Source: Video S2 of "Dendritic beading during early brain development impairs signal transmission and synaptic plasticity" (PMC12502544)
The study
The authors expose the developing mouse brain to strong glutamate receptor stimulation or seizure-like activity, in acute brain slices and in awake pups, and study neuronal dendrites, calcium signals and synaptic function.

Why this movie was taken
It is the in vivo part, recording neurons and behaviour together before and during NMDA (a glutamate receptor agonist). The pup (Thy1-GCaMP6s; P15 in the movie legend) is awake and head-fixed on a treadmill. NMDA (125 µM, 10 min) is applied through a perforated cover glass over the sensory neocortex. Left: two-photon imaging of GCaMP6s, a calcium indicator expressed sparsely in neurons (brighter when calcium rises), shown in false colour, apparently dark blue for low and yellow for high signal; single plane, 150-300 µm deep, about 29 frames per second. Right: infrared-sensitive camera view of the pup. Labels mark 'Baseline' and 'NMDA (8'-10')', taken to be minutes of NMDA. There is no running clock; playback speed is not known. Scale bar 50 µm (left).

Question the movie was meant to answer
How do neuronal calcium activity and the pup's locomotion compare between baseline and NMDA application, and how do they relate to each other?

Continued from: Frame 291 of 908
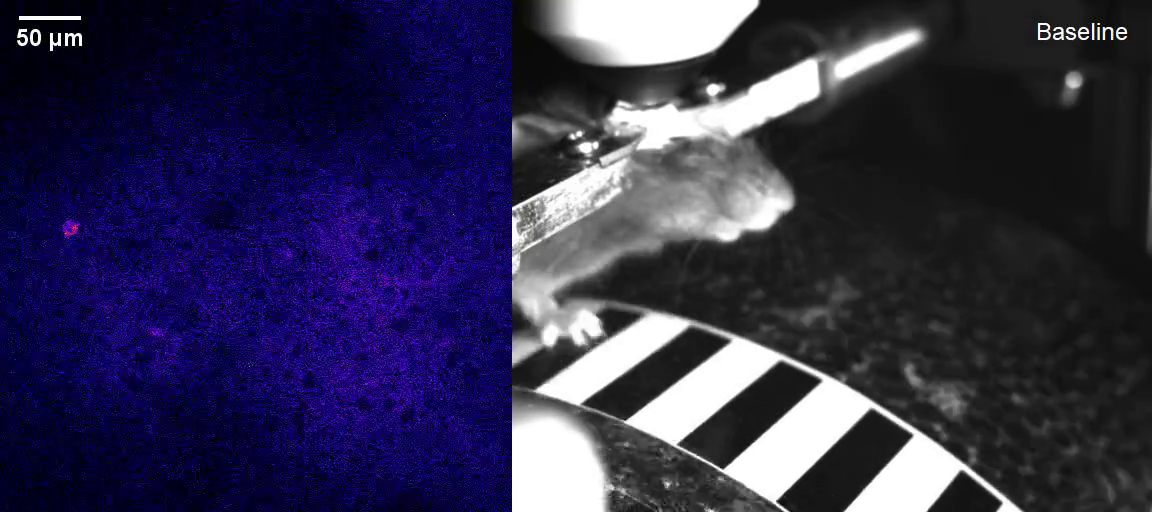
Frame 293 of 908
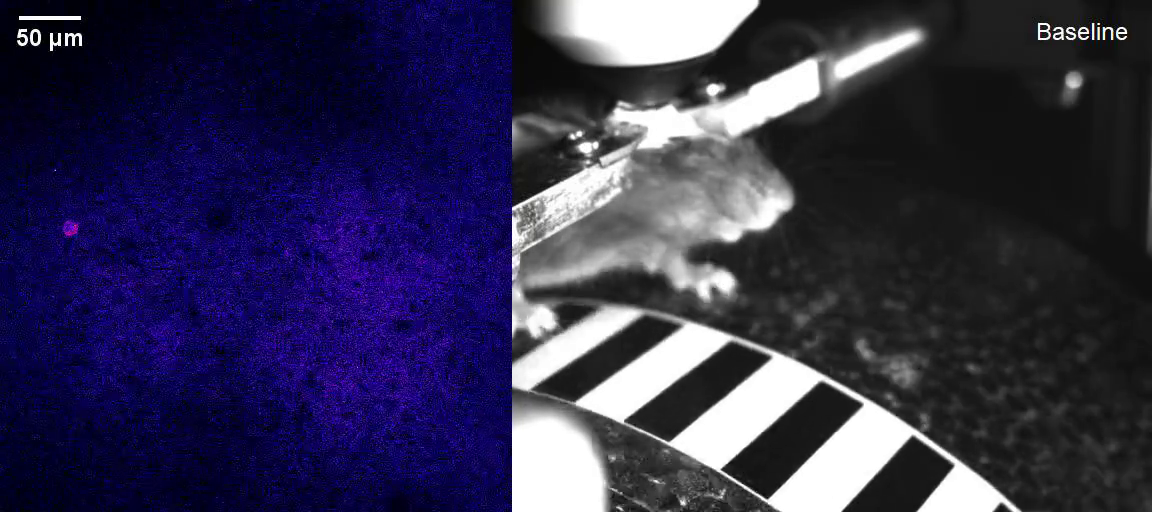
The pup keeps stepping. One forepaw has swung out beneath the chin with its digits spread, while the other sits further back on the wheel, probably the paw that was just planted and is now carried rearward in stance as the wheel turns. The swing appears abruptly, in a single step, so the movie probably samples the stride coarsely and cannot show whether firing follows each step.

The cortical neurons again recruit no clear new soma with this step. The lower cell of the pair stays visible and looks slightly dimmer, with no clear change in its outline. Either calcium extrusion has gained a little on entry or the plane has moved slightly; this step cannot tell them apart. The faint arc below the lost ring merges into the neuropil, so it never became convincing recruitment; focus or a brief, weak signal could explain it.

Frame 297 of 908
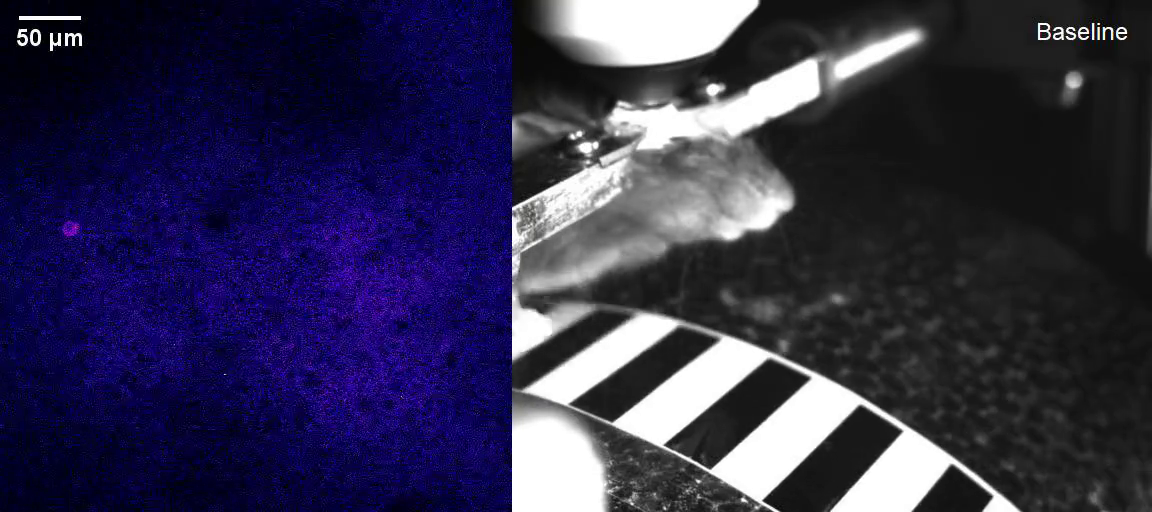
The pup keeps its forelimbs cycling. The paw that was reaching beneath the chin draws back toward the chest and then out of view, leaving one paw at the rear of the visible wheel, whose stripes continue to shift. The landing of the reaching paw is not visible, so I cannot tell whether it completed a stance or was simply withdrawn.

The cortical neurons stay nearly silent through this exchange: the lower cell of the pair is still the only clearly active soma, and no other joins. It looks slightly dimmer and smoother, which could mean that calcium extrusion has begun to outpace entry. However, the small unlabelled or quiet gaps elsewhere also change sharpness, so a slight shift in depth explains it equally well. Stepping with so little activity in this plane again argues against locomotion by itself keeping these neurons' calcium high.

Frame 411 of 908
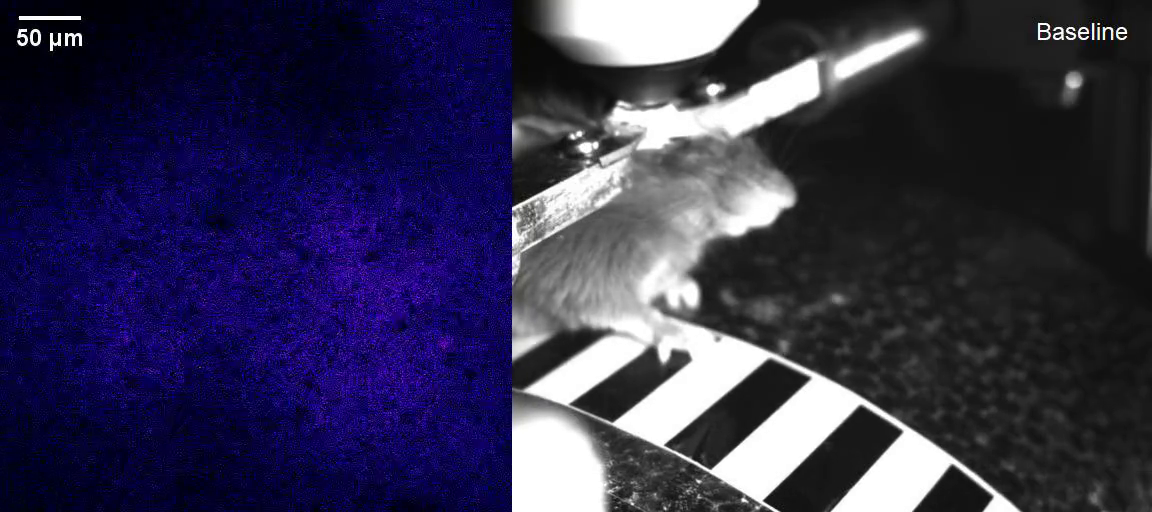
The pup stops running and settles, and the last active cortical neurons in this plane return toward resting calcium while it sits still. One forepaw comes down with digits spread while the other stays tucked under the chest; posture and wheel then hold, apart from small forepaw adjustments.

The lower cell of the pair dims around the stop, partly recovers early in the rest, fades, and rises weakly once more later, joined faintly by its upper neighbour each time. Both then fade into the neuropil and stay lost. Each rebound is smaller than the cell's level during running, as if spiking comes in weakening bursts. With the body nearly still and the quiet, dark gaps staying sharp, focus shift is a weaker explanation now: firing has probably ceased, letting pumps and Na⁺/Ca²⁺ exchange clear the load, as in healthy neurons.

A small far-side soma or process brightens as the pup settles, weakens, brightens again during rest and dims. Its drive is therefore partly independent of locomotion. Unlike the earlier long pause, this one has not brought broader recruitment, a neuropil ramp or a new bout.

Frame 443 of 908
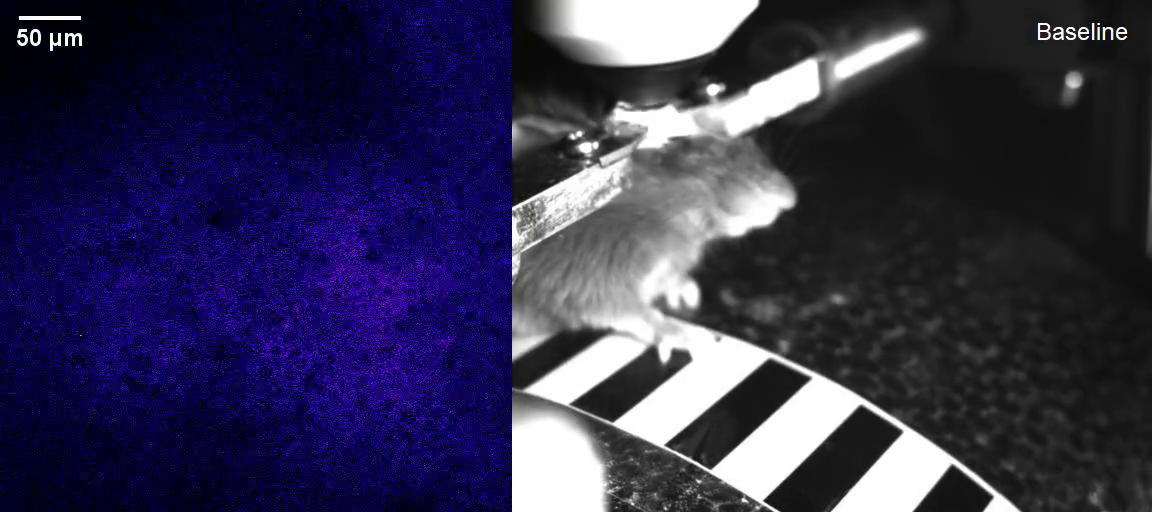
The pup stays at rest and its cortical neurons stay near resting calcium, so this is the quiet floor of the baseline. Wheel, paws and head hold still, and no clear new soma or process lights up. The small far-side soma or process is the last structure to stand out. It fades unevenly toward the neuropil and leaves only a faint trace, which fits calcium extrusion after its drive ended. The dark gaps stay recognizable, so a large focus change is unlikely to hide active cells.

The neighbouring pair does not return, so its firing in the earlier pause was not a fixed property of rest. Quiet wakefulness here includes both active and near-silent periods, and calcium activity and movement are now low together. That fits shared arousal or network state, but does not establish it. Isolated spikes could still go undetected in this dim signal.

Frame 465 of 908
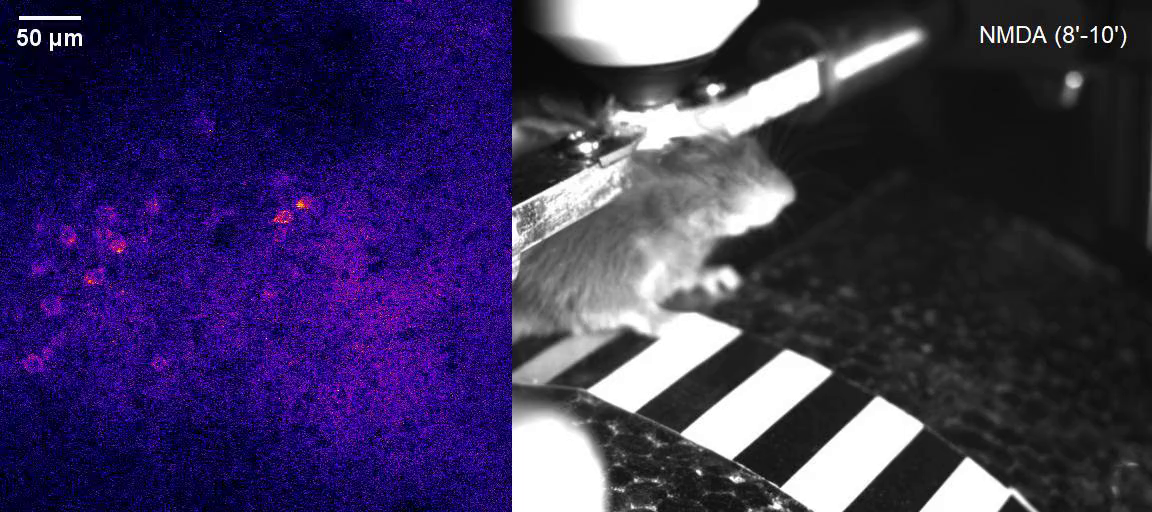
After about eight minutes of NMDA, about a dozen cortical somata stand out at once, far more than in any baseline episode. Most cluster on one side of the field, with two very bright ones beside a large dark gap, probably the same vessel seen at baseline. NMDA receptors can admit calcium directly once depolarization relieves their magnesium block, and the resulting spiking would add entry through voltage-gated channels and excite connected cells.

The comparison with baseline has limits. The tissue has shifted about 10 µm, and around the cluster the pattern of dark gaps no longer matches baseline, whereas it matches better on the far side. The plane there is probably different, so some clustered cells may simply have come into view. The diffuse signal is about half again brighter, but the dark vessel lumen brightens in proportion, so display scaling or gain, or out-of-focus light, could explain it as well as neuropil calcium.

Several cells remain rings, so GCaMP6s still appears excluded from their nuclei; in neonatal slices, filling of the nucleus marks calcium-overloaded neurons [PMC11232372]. The pup holds a forepaw off the wheel, but the recording has jumped several minutes, so the shifted wheel does not show running. Whether calcium is sustained or still recovers is not yet visible.

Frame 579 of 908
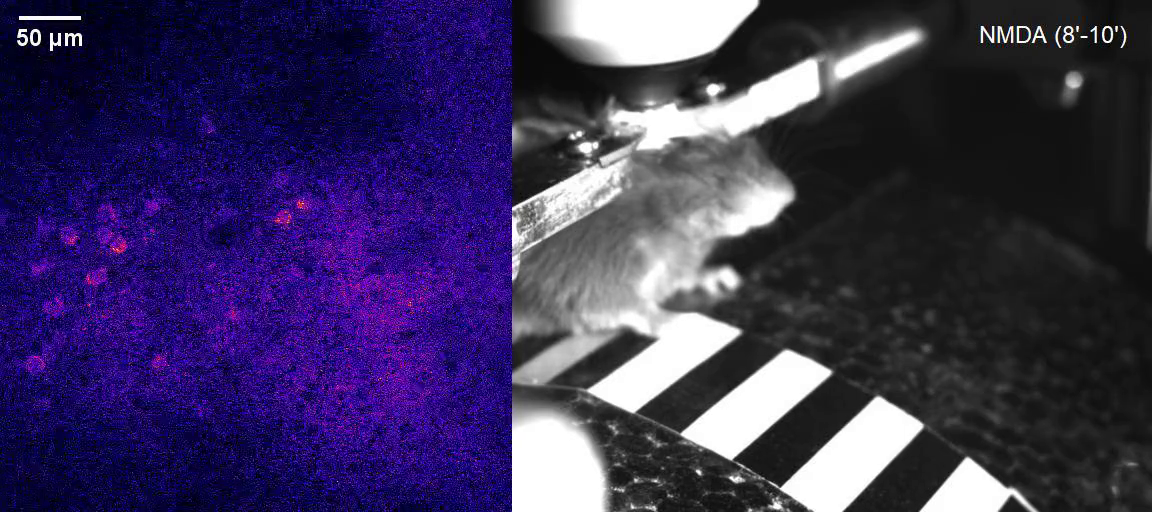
Under NMDA, the cortical neurons show two calcium patterns at once while the pup sits motionless, with wheel, head and raised forepaw unchanged. The clustered somata hold a moderate, nearly steady rise throughout. Tonic NMDA receptor current and repeated spiking probably keep calcium entry matched to extrusion there, although slowed extrusion would look the same. A change in imaging depth since baseline could also have brought some of these cells into view.

The two bright cells beside the dark gap instead fade almost into the neuropil, flare again together with a third cell just below them, then weaken. Another ring-shaped soma, far from them, flashes when they are dimmest, and a different one lights up briefly later. These cells can still clear calcium, so they are not in lasting overload. The neuropil brightens when the pair does, suggesting shared network bursts. The steady cluster and sharp dark gap argue against focus shift. Unlike at baseline, repeated recruitment here brings no locomotion.

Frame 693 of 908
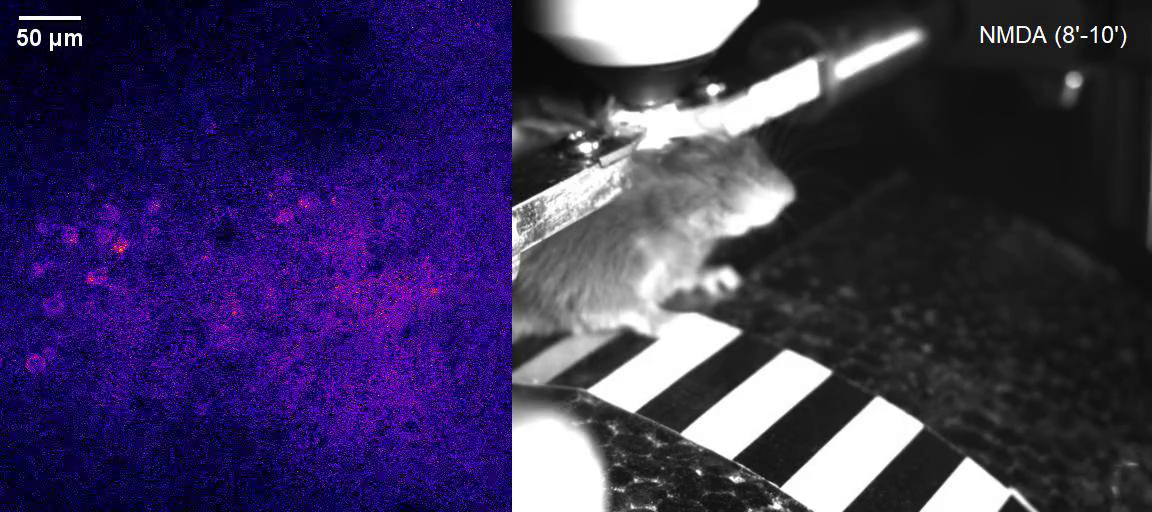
Under NMDA, the cortical network keeps producing brief field-wide calcium surges while single neurons join them unequally and the pup stays motionless, with the raised forepaw and wheel unchanged. The neuropil rises and falls several times, in step on both sides of the field, so shared synaptic or network activity probably drives it. The pair beside the dark gap is visible early, brightens modestly during one surge, fades nearly into the neuropil, then returns unequally: the upper cell flares more strongly, and both are weaker again by the end. Another surge passes with the pair almost silent. The pair therefore joins only some network events, perhaps depending on each cell's own input and excitability.

During the surge that the pair misses, a different soma away from the gap lights up more brightly than any other isolated cell so far in NMDA and then decays smoothly to its starting level. It can evidently still clear a large calcium load. Other somata and small processes also flash briefly.

The clustered somata hold nearly constant GCaMP6s signal, so their calcium entry and extrusion probably remain balanced at a raised level; high resting indicator signal or slowed clearance could look similar. Local activity and locomotion stay uncoupled here, but stillness alone does not show that NMDA suppressed movement.

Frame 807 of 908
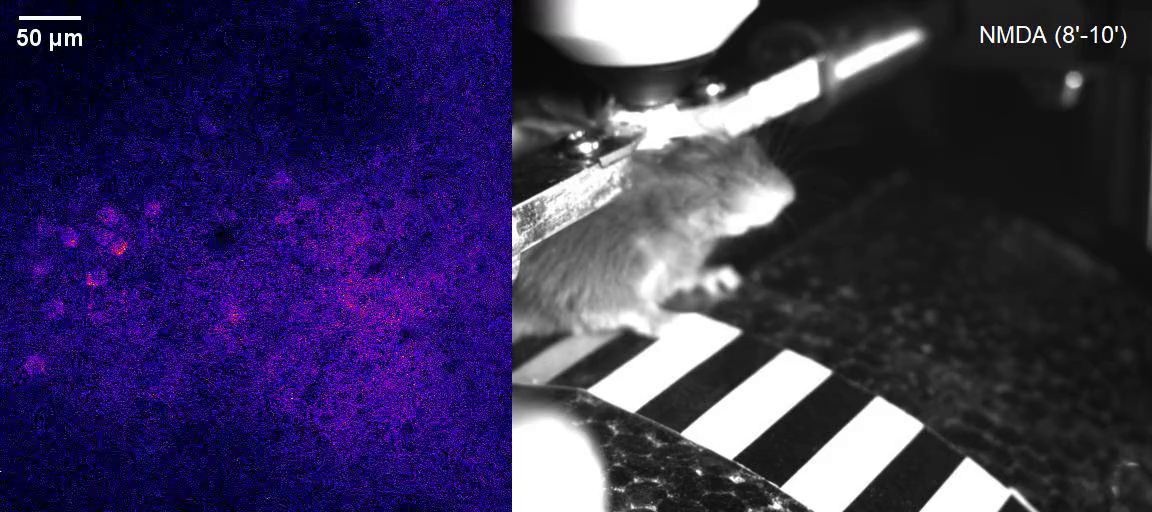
Under NMDA, the two neurons beside the dark gap fire partly together and partly alone. The lower cell first brightens while the upper stays dim. The upper then flares with the lower close behind, both brighten together in a later surge, and after sinking almost into the neuropil they show one more small rise, stronger in the lower cell, before both are faint at the end. Each still clears its calcium load between probable spike bursts. Since these neighbours presumably see similar NMDA, their unequal flares point to each cell's own synaptic input and excitability acting on top of shared drive.

The shared part is visible in the neuropil, which surges across the field with the upper cell's two largest flares and with brief flashes of several other somata and processes. The lower cell's solo flare comes without such a surge. After the joint surge the neuropil falls to the lowest level yet seen under NMDA and stays fairly quiet, so this network still returns toward a floor.

The clustered somata stay moderately raised, though several dim slightly, with no sign of runaway overload. Their rings look more filled at the end, but the image is also smoother, so this is weak evidence for GCaMP6s entering nuclei. The pup stays motionless, so these flares still evoke no locomotion.

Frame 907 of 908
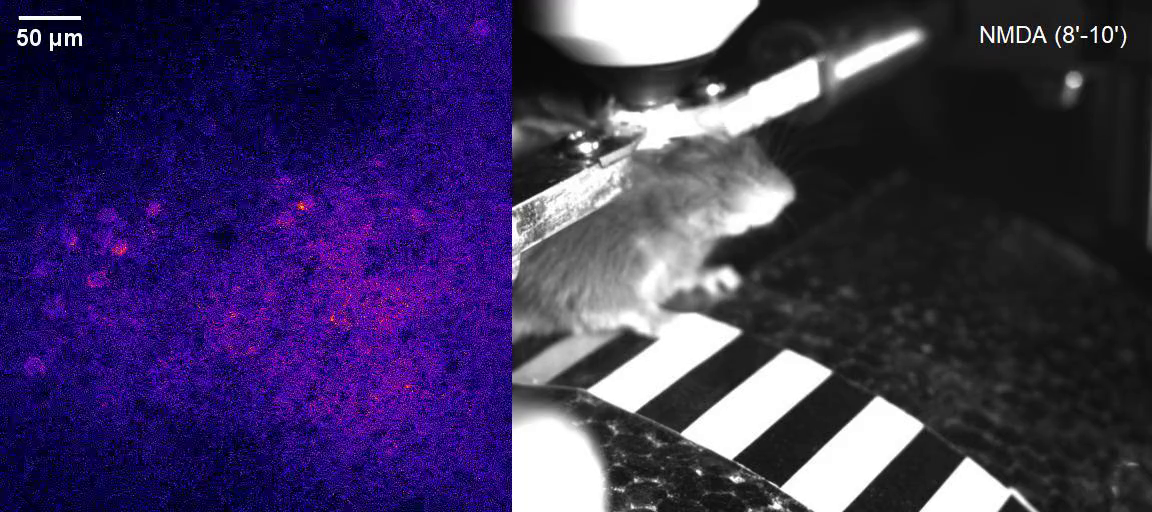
In the last part of the recording, NMDA-exposed cortical neurons enter their longest network surge of the NMDA excerpt while the pup stays motionless. From a quiet start, the neuropil rises across the field, stays high with small fluctuations for about 60 frames, falls back and is rising again at the end. Beside the dark gap, the upper cell brightens early in the surge. The lower joins while the upper is still bright, then outlasts it, and finally fades as the upper partly recovers. Their bursts are staggered but overlapping, as expected from shared drive filtered by each cell's own excitability.

Several other somata flash singly at different places and moments. One is a crisp ring that is soon lost, so it still excludes GCaMP6s from its nucleus and clears its calcium. The clustered somata stay raised, although several have dimmed by roughly a fifth or more since the start of NMDA, through slow recovery, bleaching or focus drift.

At baseline, a population rise preceded two running bouts, a third restart came without one, and activity and movement were low together at the end. Under NMDA, calcium events are more frequent, yet no running follows. This fits local drive uncoupled from locomotor state, but does not show that NMDA caused the immobility.

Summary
Pyramidal neurons in the pup's sensory neocortex admit calcium through voltage-gated channels when they spike and through NMDA receptors when glutamate meets depolarization; pumps and exchangers then clear it. With no clock, times are frame numbers.

At baseline, most neurons began at low calcium (frame 1). A neighbouring pair, a few others and the neuropil brightened before the pup ran (by 87). The rise peaked near 105 and subsided while running continued (113–131). During the next pause the pair first dimmed, then a broader rise built up and running resumed as it began to fall (by 233). The pup then halted briefly and restarted with about one active cell (289). After it stopped, the remaining activity faded in weakening rebounds (411–443).

At 8–10 minutes of NMDA (465–907), about a dozen somata, mostly clustered, held steady, raised signal. Others, notably two beside the dark gap, flared and recovered repeatedly, and the neuropil surged across the field about eight times, against two at baseline. The pup stayed motionless.

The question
The movie answers this partly. At baseline, neuronal calcium activity was sparse and episodic, and the pup alternated between running and rest. A population rise preceded two running onsets (frames 87 and 233), and activity and movement were both low at 443. The link was loose: calcium fell while stepping continued (119–131, 239–289), rebuilt during a pause (by 233), and did not precede the restart before 289. Under NMDA, local calcium events and field-wide surges were more frequent, without locomotion (465–907), so the two appeared uncoupled. However, this is one pup with few bouts, short excerpts and no vehicle control. The plane differed between epochs, especially around the cluster, and the dark vessel lumen brightened in proportion to the neuropil, so neither the steady cells nor the higher background prove recruitment. The repeated transients are the firmer evidence. The movie cannot show that NMDA caused the immobility.

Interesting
First, somata and neuropil rose before two running onsets while the wheel was nearly still, then fell during running. In adult barrel cortex, activity increases during running and whisking [PMC6565743]; the earlier rise here could reflect arousal or movement preparation rather than paw feedback. My confidence is low to moderate, with few bouts and assumed synchrony. Many bouts aligned to wheel onset, with pupil and whisker tracking, would test it.

Second, neurons under NMDA split into steady and fluctuating groups. They may differ in NMDA receptor current, calcium clearance or cell type, or in drug access or resting indicator signal. In neonatal slices, neurons with tonically high signal and filled nuclei did not respond to NMDA puffs [PMC11232372], but several steady cells here remain rings. I am fairly confident of the split, not its cause. Tracking the same cells in volumes through application and washout, with cell-type labels and targeted patch recordings, would help.

Third, the two cells beside the dark gap recovered repeatedly late in NMDA, with staggered but often overlapping flares. The upper followed the neuropil surges closely and the lower much less. This suggests retained calcium clearance and shared network drive filtered by private input. I am moderately confident of both. Longer multi-plane recordings, plus local AMPA receptor or sodium channel block, could separate network input from intrinsic bursting.

